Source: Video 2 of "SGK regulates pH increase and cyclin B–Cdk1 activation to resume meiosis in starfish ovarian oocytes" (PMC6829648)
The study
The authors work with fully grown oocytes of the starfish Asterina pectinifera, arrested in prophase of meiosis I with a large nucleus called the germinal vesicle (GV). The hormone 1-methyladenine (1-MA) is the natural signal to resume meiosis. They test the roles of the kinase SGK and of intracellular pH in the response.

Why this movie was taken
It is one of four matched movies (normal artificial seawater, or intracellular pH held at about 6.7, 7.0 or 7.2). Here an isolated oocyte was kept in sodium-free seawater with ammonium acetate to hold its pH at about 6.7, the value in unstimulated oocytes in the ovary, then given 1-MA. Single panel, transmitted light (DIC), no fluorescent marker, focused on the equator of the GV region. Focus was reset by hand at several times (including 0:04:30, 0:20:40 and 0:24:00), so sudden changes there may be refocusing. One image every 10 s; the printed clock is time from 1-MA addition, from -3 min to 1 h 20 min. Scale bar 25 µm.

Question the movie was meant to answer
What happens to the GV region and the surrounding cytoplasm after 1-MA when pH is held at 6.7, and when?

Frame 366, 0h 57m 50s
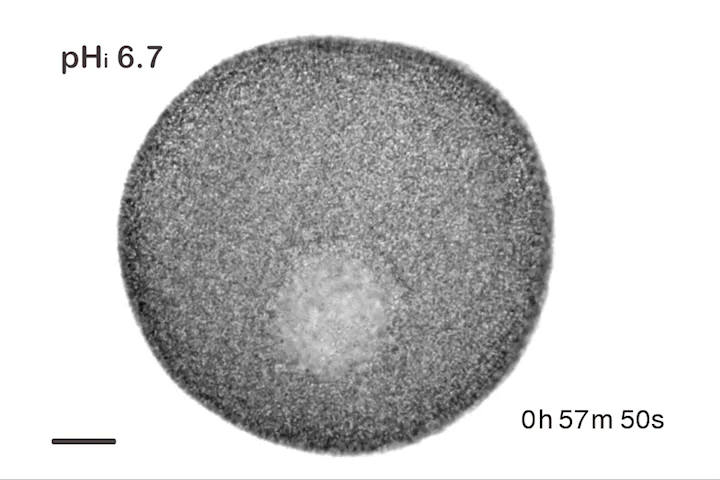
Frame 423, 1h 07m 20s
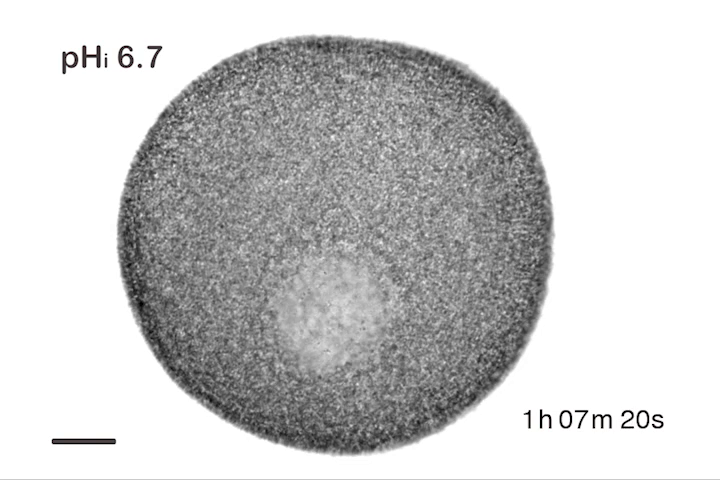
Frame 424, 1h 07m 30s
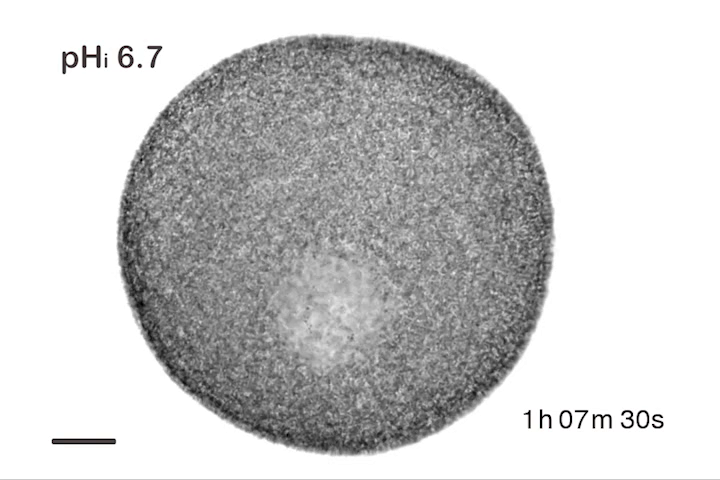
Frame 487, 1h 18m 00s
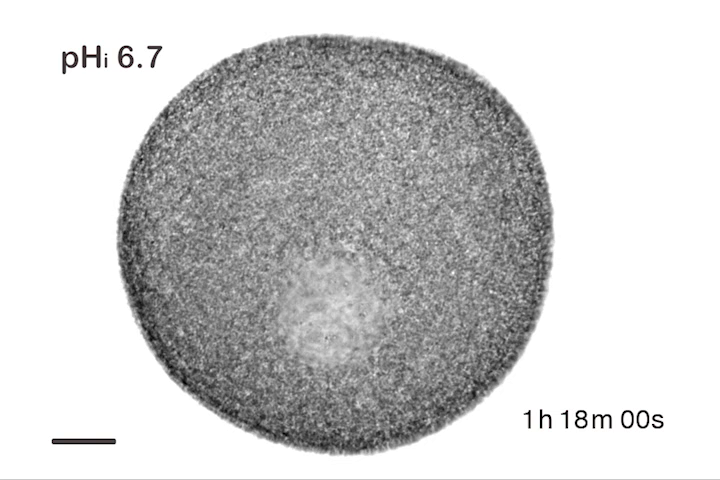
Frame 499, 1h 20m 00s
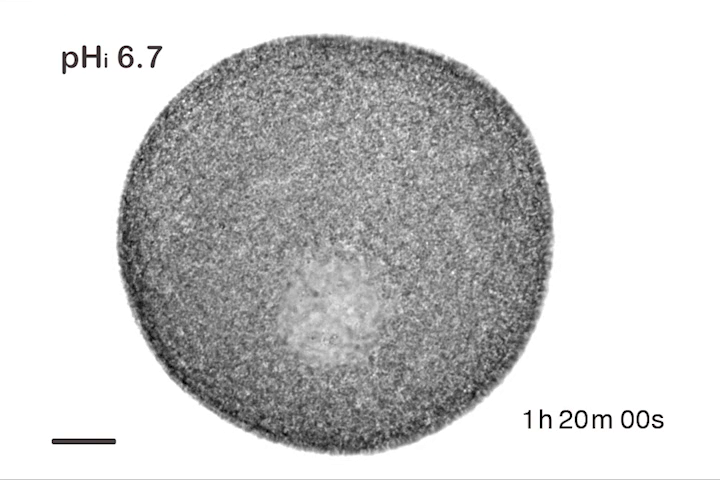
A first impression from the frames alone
Cytoplasm looks jammed: the same granule landmarks stay put for more than 12 min. Frames: from 1:07:30 to 1:20:00, within one focal setting, a pale streak, small dark marks and a pale cluster keep nearly the same positions and shapes in successive close-ups. The notes call the cytoplasm motionless but do not consider it as a material state. Established: in other cells such as energy-depleted yeast, acidification can make cytoplasm more solid-like. Inference: slow mixing may come from arrested cytoplasm that cannot enter the nuclear space, rather than from a cohesive nucleoplasm.

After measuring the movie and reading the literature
Acidic starfish egg cell's granules nearly stop moving
In the one oocyte filmed at internal pH 6.7 (1 of 1), granules outside the leftover nuclear region gradually become almost still after the nucleus breaks down, while in the three comparison oocytes (one each at pH 7.0, pH 7.2 and in normal seawater) they keep reshuffling; why is untested.

What is missing comes first: only one oocyte was filmed at pH 6.7, and no rescue, viability, no-hormone or bead test exists. Cause and mechanism are therefore untested.

After the hormone, a starfish oocyte's nucleus breaks down and yolk granules should flow into its place. At internal pH 6.7 the paper reports that this invasion stalls. The first reader noticed that granule landmarks far from the nuclear remnant did not move for over 12 minutes. The pixels confirm it.

I followed patches of cytoplasm, corrected each for drift, and asked how alike they stayed. Late at pH 6.7, all 21 of 21 patches stay above 0.85 correlation after 6 min (median 0.938). In the late windows of the three other movies none do: 0 of 24 (pH 7.0), 0 of 30 (pH 7.2), 0 of 21 (seawater), with medians of 0.36-0.65. For most of the time pH 7.0 is intermediate, but late it falls to the level of the others, so the pH order is incomplete.

The stillness builds up. It is lost around nuclear breakdown, when the cell changes shape, and then grows until 79 min. Against a purely late effect, this oocyte was already the stillest of the four before hormone, moderately, and at 34-38 min it had only regained that level (0.911 both times, 2-min lag). Later it exceeded it, which none of the controls did.

An imaging artefact is unlikely. Refocusing replaces the pattern and returning to the plane brings it back after 27-45 min. There are no duplicate frames. Loss of correlation in the controls grows as random motion would, not as steady focus drift. In the same frames the nuclear remnant and rim keep changing, though their lower contrast contributes.

Acidity is a plausible cause, not a shown one. Batch pH is flat at 6.7 for 80 min, so progressive stilling needs time or a step after breakdown. A failing oocyte remains possible; other oocytes at 6.7 keep Cdk1 active to 80 min and gather chromosomes. Arrest alone fits poorly, since pH 7.0 has equal Cdk1 activity but mobile granules. Image correlation cannot separate stiffer cytoplasm from less stirring. Whether stillness stalls the invasion is unknown, and the livelier rim argues against it.

The source figures and supplements show stills and biochemistry, not granule mobility. Nearest is acid-driven solidification in yeast and Dictyostelium. What is left as new is one animal oocyte at a physiological pH.

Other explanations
1. This oocyte is failing or energy-depleted (about 0.3). For: progressive, single cell, flat pH, no viability test. Against: remnant and rim still change; other oocytes at 6.7 keep cyclin B-Cdk1 active to 80 min (Fig. S2) and chromosomes still gather from 40 to 60 min after GVBD (Fig. 7D). None of these is this oocyte.
2. Less active stirring without stiffening (about 0.4 as mechanism within the main reading). For: disturbed microtubules and persistent F-actin meshwork at 6.7 (Fig. 7). Not separable by passive image correlation.
3. Focus, optics or codec (about 0.05). Against: pattern changes with focus and returns with it, so it is not dirt; no duplicate frames; motion is detected in this same movie; correlation loss in controls scales as random motion, not drift. Remaining: optics and contrast differ between movies, and the late fall at pH 7.0 may include focus change.
4. Meiotic arrest with high Cdk1, not pH (about 0.1). Against: pH 7.0 keeps equal Cdk1 activity to 70 min (Fig. S2) but its granules move.
5. Oocyte-to-oocyte variation (about 0.15): cannot be excluded with one cell per pH.
These overlap and do not sum to 1.

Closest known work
Nearest: PMC4850707 (opened, passages), Munder 2016: acidification immobilises organelles and tracers in yeast, fission yeast and Dictyostelium. Same: acid slows particles. Differs: passages read use DNP or energy depletion, yeast pH about 5.5-6, within minutes, by tracking. Left as new: one animal oocyte at pH 6.7, its ovarian value, with granules stilling over tens of minutes after GVBD; a solid state is not shown. PMC6264906 (opened, passages): starfish oocyte cytoplasm modelled as Newtonian fluid, about 5 mPa s, yolk particles as PIV tracers; no pH. PMC5788506 (opened, passages): actin disassembly contracts the network in the starfish nuclear region; no pH-mobility result seen. PMC10000582 (opened, passages): acid seawater alters cortical actin in starfish oocytes; no bulk mobility seen. PMC13640693 (search abstract only): local fluidisation of cytoplasmic gel in embryos. PMC6829648 is the source.

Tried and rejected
Ten-second correlation alone: about 0.99 both before hormone and late, so uninformative; lag curves used. Fixed dirt: rejected by refocusing. Duplicate frames: none. Whole-cell freezing: rejected, remnant still changes. Focus drift as cause of the controls' loss: not supported by the growth exponent. Strictly monotonic pH order: not kept, because pH 7.0 falls late. Stillness appearing only after GVBD: not kept, because a smaller difference exists before hormone. Remnant area (7630 to 6470 px after 48 min) as proof of continuing invasion: mostly steps at refocusing, not relied on.

